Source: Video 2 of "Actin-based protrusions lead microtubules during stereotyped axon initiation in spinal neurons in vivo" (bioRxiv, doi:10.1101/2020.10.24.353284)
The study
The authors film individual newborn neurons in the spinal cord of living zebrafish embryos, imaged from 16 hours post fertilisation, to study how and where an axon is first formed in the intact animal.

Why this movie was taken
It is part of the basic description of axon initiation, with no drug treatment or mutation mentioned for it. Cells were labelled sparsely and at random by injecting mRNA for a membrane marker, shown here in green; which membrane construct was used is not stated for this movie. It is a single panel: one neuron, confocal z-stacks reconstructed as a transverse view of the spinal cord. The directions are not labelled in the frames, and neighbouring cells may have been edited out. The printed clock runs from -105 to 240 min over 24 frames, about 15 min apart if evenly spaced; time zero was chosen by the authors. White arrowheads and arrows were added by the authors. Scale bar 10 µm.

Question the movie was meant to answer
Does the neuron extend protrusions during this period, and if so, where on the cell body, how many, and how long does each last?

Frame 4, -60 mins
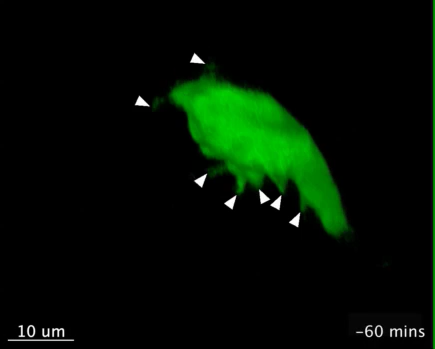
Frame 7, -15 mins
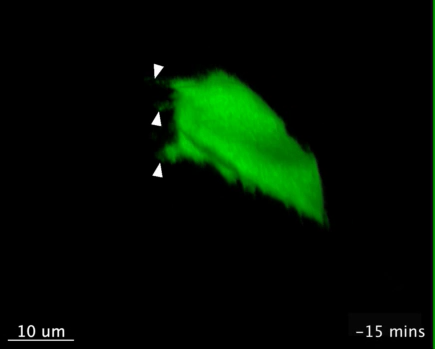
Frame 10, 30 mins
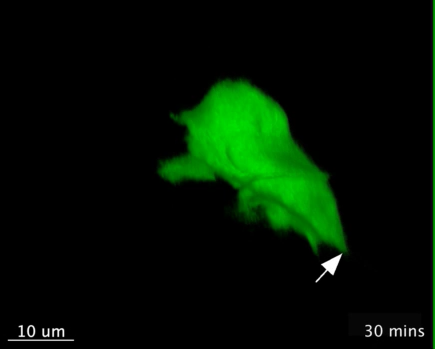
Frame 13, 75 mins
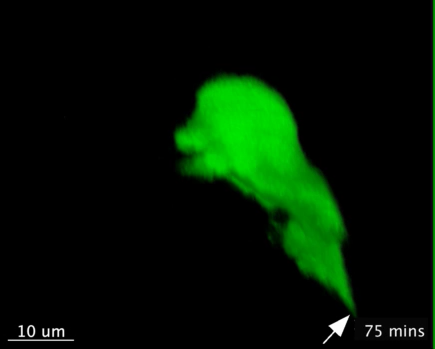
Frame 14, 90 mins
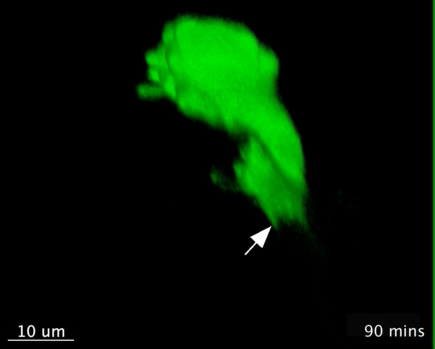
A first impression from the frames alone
The axon site is rehearsed by a thin thread before the pole persists and grows. Frames: a 5-6 µm thread leaves the tapered pole at -30 min and is largely gone at -15 min. From 0 min the pole stays, and by 15-30 min its broad tip lies close to where the thread had ended. A fine point near this pole was also marked at -90 min. Inference: initiation may be a change in stability at a site already favoured, perhaps along a tested or adhesive path, rather than first use of that site or victory by an arbitrary protrusion. Drift and re-rendering limit the positional match, and the thread could be a retraction fibre.

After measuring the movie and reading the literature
A brief thread appears where the axon forms
About 20 to 30 minutes before its axon settles, this one neuron puts out a thin five-micrometre thread at the same ventral corner and loses it, an example of the unstable protrusions the authors already describe before the stable axon.

The test that 'rehearsal along a tested path' needs, many cells filmed every 1-2 min with fixed landmarks, cannot be run on these movies, and the partial tests available lean against the path part. What stands is narrower and is the authors' own view.

Newborn zebrafish spinal neurons withdraw their early processes and then make one axon from the baso-ventral corner. In this neuron a thread about 5 µm long and 0.6-0.9 µm wide leaves that corner in frame 6, dim but well above background. Frame 5 shows none and frame 7 only a short point. So it is real: one thread, one frame, one cell.

The thread is not special to the axon's place. Counting thin pieces of 2 µm or more in frames 1-7 gives 5 near the pole and 9 elsewhere, or 0 and 6 at a stricter threshold that loses the thread itself. The later pole tip comes within 1.4-2.5 µm of the thread's end, no better than the registration. The broad pole had been within 0.6 µm of it at -60 min and covered most of its footprint. A retraction fibre is possible, though nothing is seen at -45.

A change in stability is seen better in a second cell. In Video 10 thin ventral extensions occur in 8 of 37 frames before 0 and 0 of 20 from 0 on, and tip scatter halves, from 1.47 to 0.66 µm. Yet pre-axonal tips sit on average 2 µm to one side of later ones. Video 08 is partly similar; Videos 06 and 07 cannot decide; Video 11 is drug-treated.

The paper states this already. Protrusions become restricted to the baso-ventral position from which the axon extends; F-actin there coincides first with unstable and then with stable protrusions. Fig 1C prints the thread, unmarked. Fig 4G traces the fluctuating tip. In Fig 1 supplement 1, 3 of 10 cells have a longer protrusion before 0 than at 0, and 2 of 10 only lengthen. Fig 5 measures transient protrusions, in nocodazole, at 4.4 µm by 0.98 µm lasting 16 min, the class this thread fits. The published version repeats the account, and Laminin-dependent stabilisation of a contacting process is known in retinal ganglion cells.

Seen: a transient thread at the later axon pole, and steadier tips after 0 in one other cell. Untested: its actin content here, adhesion, any causal role. Side note: Fig 1C and the movie give different times for what appear to be the same frames, so the lead is 20 or 30 min.

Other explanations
Retraction fibre (about 15%). For: the broad pole covered this ground at -60 and then shortened; thin and straight. Against: no thread at -45, just after the shortening, though a different rendering there could hide it.
Rendering or cropping effect (about 5%). For: frame 5 has an abruptly blunt pole; volume-rendered, perhaps hand-masked; the thread is lost at threshold 30. Against: continuous with the cell, far above background, printed in Fig 1C -20m.
Tested or adhesive path: not distinguishable from geometry. Anything leaving the pole follows the curved basal edge; the broad pole had been there first; the match is within registration error. Fig 6 supports a Laminin cue for axon position in groups of cells, but does not follow early threads.
Competition among arbitrary neurites: disfavoured by the baso-ventral axon position in 86 cells (Fig 1D), not by this movie.

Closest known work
Nearest: PMC9638849 (passages read), the published version: same cell and same statement, the axonal protrusion being 'much larger and more stable than the earlier filopodia'. What is left as new is only the tracking of this one thread.
PMC6584357 (passages read): somatic filopodia that diminish before axon formation in 23/27 spinal neurons; not site-matched.
PMC3087191 (passages read): retinal ganglion cells; Laminin contact stabilises the contacting process, which becomes the axon, while others retract. Different cell, Kif5c readout.
PMC3863414 (abstract only): worm HSN outgrowth as biased stochastic fluctuation; conceptual neighbour.

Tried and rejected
Edge alignment to sharpen the positional match: did not improve it. Counting threads by location in Video 02 to show a pole bias: came out against it. First Video 10 tracking without drift correction and with held frames: replaced by a check, same direction. Taking the movie clock as exact: Fig 1C disagrees. Video 07 as a true negative: only two pre-axon frames. An earlier reading of Fig 1 supplement 1 as two cells longer before 0: three on enlargement.

